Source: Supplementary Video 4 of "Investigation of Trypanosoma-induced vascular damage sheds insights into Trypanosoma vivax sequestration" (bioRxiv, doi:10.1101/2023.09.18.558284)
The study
The authors infect C57BL/6 mice with one of three trypanosome species (T. brucei, T. congolense or T. vivax) and use intravital microscopy to compare where the parasites are, how vessels change, and how parasites behave in vessels.

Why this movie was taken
It is one of five movies used to examine T. vivax (strain Y486) in the vessels of living, anaesthetised mice. The legend gives the organ as pancreas. Blood flow was blocked by capillary ligation so that parasite displacement, if any, could be observed. Mice received intravenous 70 kDa FITC-Dextran, which marks the inside of vessels and shows parasite bodies by contrast, and Hoechst 33342, which stains nuclei and kinetoplasts. The file is one greyscale panel, apparently the FITC-Dextran signal (bright); the channel is not labelled. Spinning-disc confocal, 40x water objective, 5 frames per second, 10 frames (about 2 s). No scale bar or clock; day of infection not stated.

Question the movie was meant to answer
With blood flow blocked, how do the parasites in the vessel move, and do they change position?

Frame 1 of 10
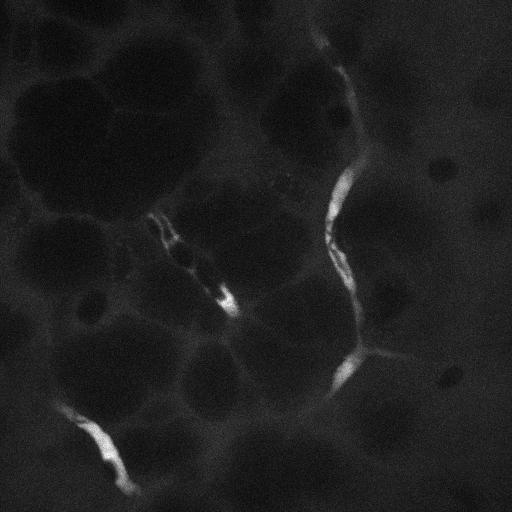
These are pancreatic capillaries threading between large rounded profiles, probably acini or fat cells, in a mouse infected with *T. vivax*. Normally, pressure-driven flow pushes plasma and deforming red cells through these tubes, which are barely wider than a red cell. The trypanosome is a slender swimmer whose flagellum, attached along the body, sends bending waves that drive it forward. Flow can carry a parasite faster than it swims, so ligation removes that transport and asks what the flagellum achieves alone in a confined lumen.

The 70 kDa dextran is concentrated in the capillaries, so at least these stretches still hold plasma tracer; the faint signal between the profiles could be leaked dextran, out-of-focus vessels or autofluorescence. In the long capillary, plasma fills one segment almost evenly, but just beyond it thin dark strands run lengthwise and cross in a narrow bend. Their slender shape fits one or more trypanosomes excluding dextran, lying along the vessel axis. In the neighbouring capillary, rounder dark bodies nearly fill the lumen and leave plasma as thin rims, more like packed red cells, although parasites could be among them. Patchy filling may reflect cells plugging the lumen or vessels leaving the focal plane. One frame cannot show whether flow has stopped or the parasite is beating.

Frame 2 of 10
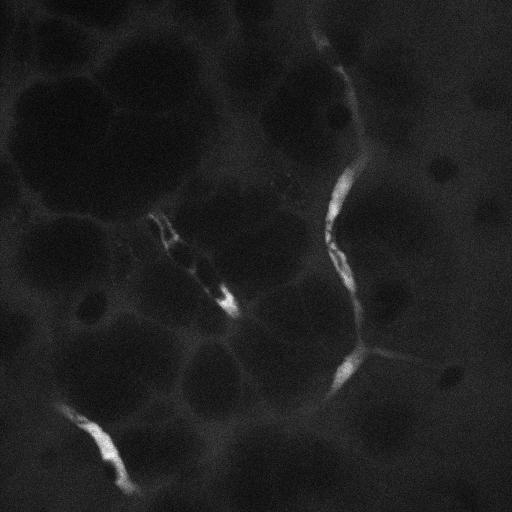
Blood in these capillaries is essentially at a standstill. The rounded cells in the neighbouring capillary keep their places and thin plasma rims, and the plasma-filled segment of the long capillary keeps its ends. In other vascular beds, freely flowing red cells move at hundreds of micrometres per second, so they would shift by many cell lengths in 0.2 s. This supports an effective ligation, although the packed cells could also be jammed locally.

Against that still background, the slender dark strands in and just beyond the narrow bend have changed slightly. Below the bend, the dextran-excluding gap looks broader and its edges have shifted sideways, while the whole group stays in the same stretch. That fits a trypanosome whose flagellum bends its body within the lumen, pushing plasma aside without yet moving it along the vessel. The change is small, so a slight focus shift remains possible, and one interval cannot show a beating rhythm.

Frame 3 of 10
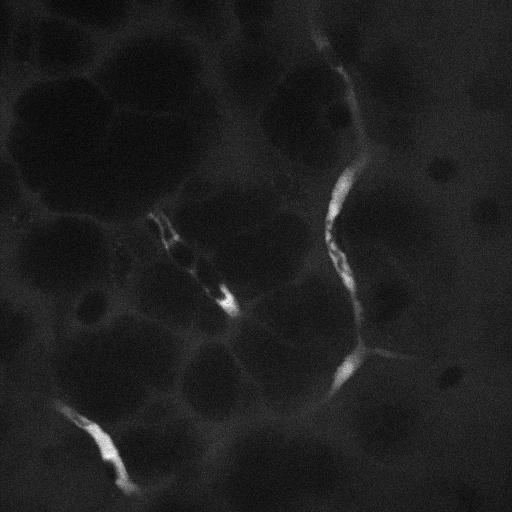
The slender body just beyond the narrow bend has changed shape again without leaving its stretch of capillary, which strengthens the case for a living trypanosome flexing in place. The plasma gap it makes was long and narrow. It now looks shorter and more kinked, with dextran filling back in at the end farther from the bend. The rounded cells in the neighbouring capillary, the plasma bridge between two of them and the thin side branch are all unchanged, so neither residual flow nor a focus shift is a likely cause.

The third capillary changes about as much. At one end of its filled segment, a thin dark strand that slanted across the lumen now lies more lengthwise near one wall and hooks across where the filled plasma begins, possibly a second flexing parasite.

Probably the flagellum, attached along the body, is throwing it into bends while the walls limit how far it can swing. In cultured *T. brucei*, the flagellum beats many times per second, so each 0.2 s interval may hide several beats. Shape change is therefore readable here, but beat rate and wave direction are not. No net displacement is evident yet.

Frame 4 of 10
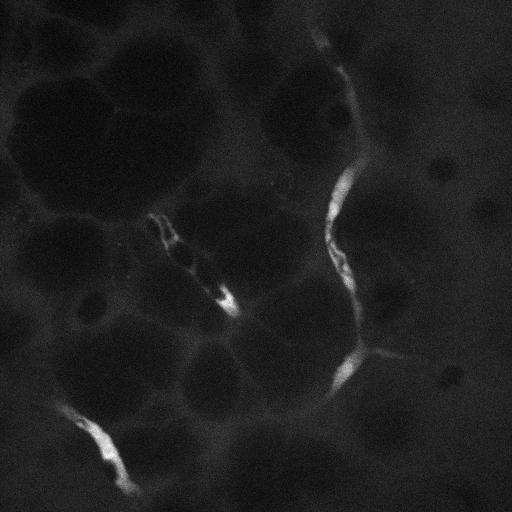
The parasite just beyond the narrow bend is still flexing, and its dark outline has opened out again after the shorter, kinked shape of the last interval. Thin plasma rims now enclose a longer gap that starts right at the bend, and the rim on one side bows outward. Dextran has brightened inside the far end of the gap. Probably a bend in the flagellum and attached body is pressing toward that wall, squeezing plasma into a film there and letting it in elsewhere.

Within the bend the change is small. One of the oblique dark bands that crossed its tracer has faded, so that part of the body may now lie along a wall or just out of the focal plane. The band nearest the active stretch still crosses the lumen in the same place and leads into the moving strand, so the body has not been drawn out of the bend. The rounded cells in the neighbouring capillary remain in place, which again argues against flow.

In the third capillary, the slender dark streak has curled into a small arc around a pocket of plasma, which supports a second moving parasite.

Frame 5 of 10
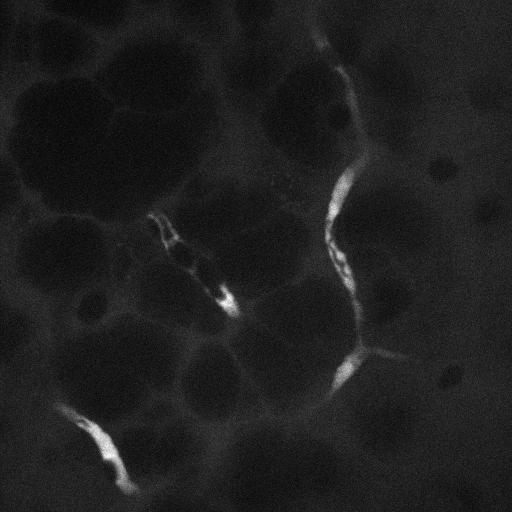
The parasite just beyond the bend has swung across the lumen, the clearest sign so far of side-to-side bending. Where its body had pressed one wall and thinned the plasma there to a bowed film, dextran now fills a bright pocket. The dark gap has narrowed to a slanting strand nearer the opposite wall, with a small kink toward its far end. Plasma excluded at one wall 0.2 s ago has returned as the body moved off, so the parasite and tracer are trading places locally. A focus shift alone would not easily produce this swap, because the vessel edges and the rounded cells in the neighbouring capillary hold still.

Probably the flagellar wave has reversed the curve of this part of the body, though unseen beats may lie between frames. The strand still occupies the same stretch beyond the bend, so the motion has not yet produced clear travel. In the third capillary, the dark arc around its plasma pocket has hardly changed. That second parasite, if it is one, was nearly still or had returned to the same posture, while the first made its largest change so far.

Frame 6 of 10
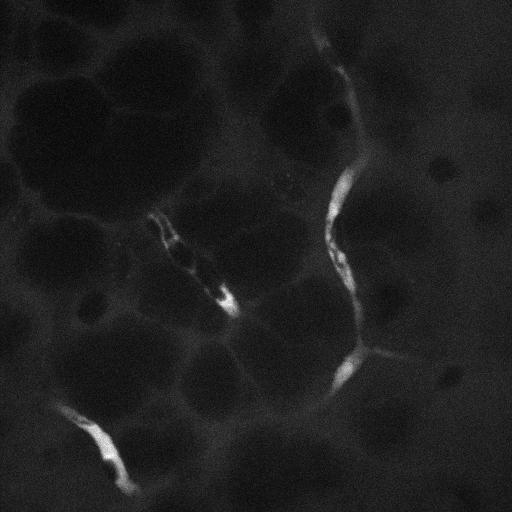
The parasite just beyond the bend has curled up and shortened its reach along the capillary. Its slanting strand now ends in a small hook around a bright pocket of plasma, and dextran fills the far part of the segment almost evenly where the kinked end lay 0.2 s ago. Probably a tight flagellar bend has folded the body back on itself. The far end could instead have tilted out of the focal plane, although the plasma filling its place shows that it no longer blocks the lumen there.

Inside the bend the tracer pattern is essentially unchanged, so the shortening was not matched by a slide back toward it. A similar shortening in frame 3 was followed by re-extension, so I read this as flexing about one place rather than travel. The rounded cells in the neighbouring capillary still have not moved, so flow is not doing this. In the third capillary, the arc around its plasma pocket has gone, and a dark streak slants across the lumen again, much as at 0.2 s, without leaving its end of the vessel.

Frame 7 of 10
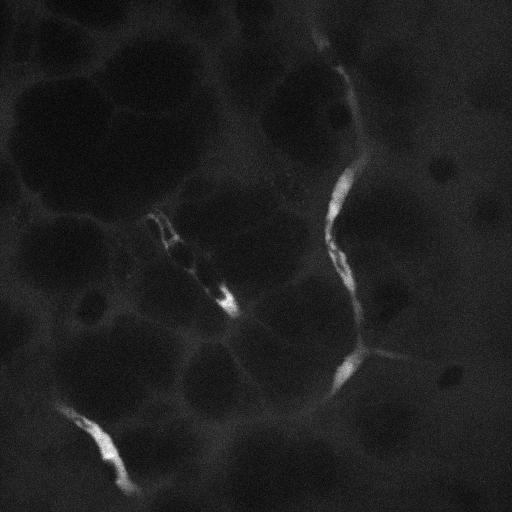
The parasite just beyond the bend has uncurled, so the hook was a passing posture and not a lasting retreat. The small hook around its plasma pocket is gone, and a smoother, elongated gap now lies lengthwise in the same stretch, with a thin plasma rim along one wall and a broader band along the other. This second cycle of shortening and re-extension, after the one in frames 3 and 4, fits a flagellum that keeps bending the body while its place along the vessel hardly changes. At five frames per second, these returns cannot be read as the beat period.

In the third capillary, the slender streak has opened into a narrow loop-like outline with plasma on both sides, reaching slightly into the brightly filled segment. A second parasite has probably flexed away from the wall there, although a small advance or tilt is possible. The rounded cells in the neighbouring capillary still hold their places, so neither change needs flow.

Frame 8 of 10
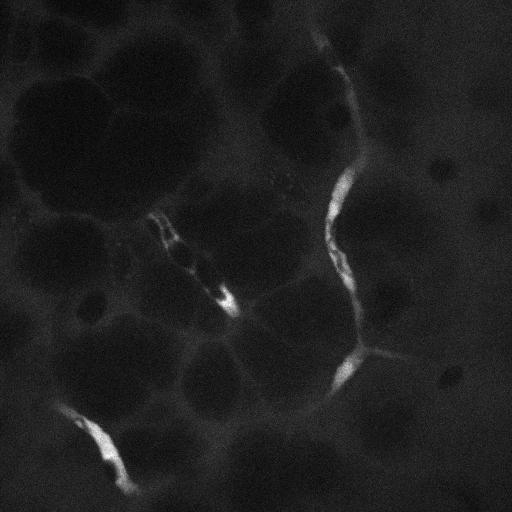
The parasite just beyond the bend is still flexing in place, and its strand has kinked again. The smooth lengthwise gap has become a bent dark strand along the middle of the lumen, with plasma on both sides and brighter dextran at the far end. This closely resembles its posture at 0.4 s, so the body is returning to shapes it has already held, as expected if bending waves pass repeatedly along a body that stays put. Two overlapping parasites could look similar, and dextran contrast alone cannot separate these.

In the third capillary, the loop has opened into a single strand that slants from one wall to the other. It cuts a small plasma pocket off from the filled segment and runs farther along one wall, while plasma has refilled the middle of the lumen where the loop lay. Probably that body has swung against the wall. The longer reach along it could be a small advance or only a change of shape.

The packed rounded cells and the thin lines between the neighbouring profiles are unchanged, so flow and focus are unlikely causes. Both putative parasites are active without clear net displacement.

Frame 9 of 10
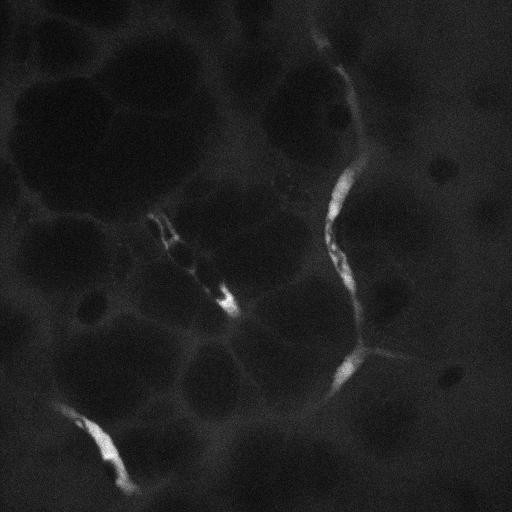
The parasite's bending is now most evident inside the narrow bend, while the stretch just beyond it changes only modestly. In the bend, a plasma pocket near the active stretch has become smaller, rounder and more isolated, and the dark bands around it have shifted. This part of the vessel had changed little for several intervals. Beyond it, the strand keeps its kinked course along the middle of the lumen, with plasma pockets on either side. Probably one sinuous body runs through both parts, and its successive curves cross the thin focal plane, so a continuous parasite can look like separate pieces. More than one parasite remains possible.

The dark band where the bend meets the evenly filled segment has not moved, and plasma still fills the far end of the stretch, so I see no clear travel. The slanting strand in the third capillary has barely changed, so that putative parasite was nearly still or returned to a similar posture between frames. The packed rounded cells also remain in place, so the blood is still stagnant.

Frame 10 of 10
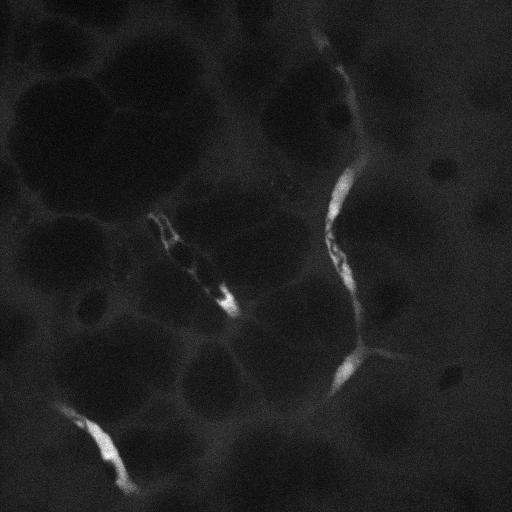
The parasite ends the movie still bending, and the largest change is again inside the narrow bend. The dark band that crossed the lumen there has moved toward the active stretch by nearly half the local vessel width. It now joins a thin, wavy strand that runs on through the stretch between plasma pockets, as expected of successive curves of one slender body, though two overlapping parasites remain possible. The band at the filled segment and the plasma at the far end keep their places, so a curve has moved without clear travel of the whole body. In the third capillary, the plasma pocket has widened and the strand beside it has blurred, a modest flex in the same place.

The packed rounded cells have kept their places throughout, so the bending is probably powered by the flagellum, not by flow. Over about 2 s the putative parasites repeatedly changed shape without clear net displacement. In mouse blood, many *T. vivax* of another strain swim at 30-40 µm/s, enough to cross two or three body lengths in this time, but others tumble in place for seconds (PMC4752354). Tumbling, blockage by cells or wall attachment could each explain the lack of travel. Narrowness alone is a weaker explanation, since *T. vivax* can swim fast between pillars only 3 µm apart (PMC4752354). The movie cannot separate these, and it is too short to exclude slow or intermittent travel.

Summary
Pancreatic capillaries in a *T. vivax*-infected mouse hold plasma (FITC-dextran), blood cells and probably trypanosomes, the cells appearing as dark gaps in the tracer. With flow blocked, any swimming must come from the flagellum, attached along the body, bending it against plasma and the walls. The rounded cells in the neighbouring capillary keep their places from 0 to 1.8 s, so blood there is essentially stagnant. Meanwhile a slender body in and just beyond the narrow bend of the long capillary keeps changing shape. Beyond the bend it shortens and kinks by 0.4 s, opens out at 0.6 s, swings across the lumen at 0.8 s and curls into a small hook at 1.0 s. It uncurls at 1.2 s and by 1.4 s returns to a kinked shape like that at 0.4 s. The strongest motion then shifts into the bend itself (1.6 to 1.8 s), and the body ends as a wavy strand. Plasma fills whatever space it vacates. A smaller dark strand in the third capillary, probably another parasite, alternates between a slanting streak and an arc or loop until 1.2 s. It then swings into a slant against one wall from 1.4 s, roughly kept to the end.

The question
The movie answers this partly. The putative parasites move by repeated bending, swinging and folding, and show no clear net displacement along the vessel over about 1.8 s. Frames 3 to 7 show the bending best beyond the bend, especially the swing in frame 5 and the curling and uncurling in frames 6 and 7; frames 8 to 10 show it within the bend, where one curve shifts by nearly half the local vessel width. Comparing frames 1 and 10 shows the dark strands still in the same stretch, while still blood cells argue against flow as the cause. Identity rests on shape and motion, since dextran contrast cannot separate one sinuous parasite from two. Five frames per second cannot resolve beat frequency or wave direction. The movie is also too short to exclude slow or intermittent travel, or to tell held parasites from ones tumbling freely, since *T. vivax* in mouse blood can tumble in place for seconds (PMC4752354).

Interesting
1. The active body stays at a narrow bend while plasma-filled lumen lies on both sides. The dark band where the bend meets the filled segment does not move in any frame, although the body's other curves do, so that end may be held. It could be attached to the wall, stopped by a second parasite, or simply tumbling; the fixed band could also mark a narrowing of the vessel. I am fairly sure it stays, but unsure why. Longer, faster imaging with labelled parasites and endothelium could show a fixed contact point, and restoring flow would test its strength.

2. The bending swaps plasma locally, yet the evenly filled parts of the long capillary on either side keep their ends. Parasites may stir stagnant plasma without pumping it along the vessel. Confidence is moderate, because dextran is bright everywhere and mixing within it is invisible. Photobleaching a short plasma segment, with and without a parasite, would measure mixing.

3. A smooth dark notch indents the plasma near the far end of the third capillary and barely changes throughout. It could be an adherent leukocyte, a bulging endothelial nucleus or a trapped red cell. I am confident it is still, not what it is. The Hoechst channel, with leukocyte and endothelial labels, would distinguish these.

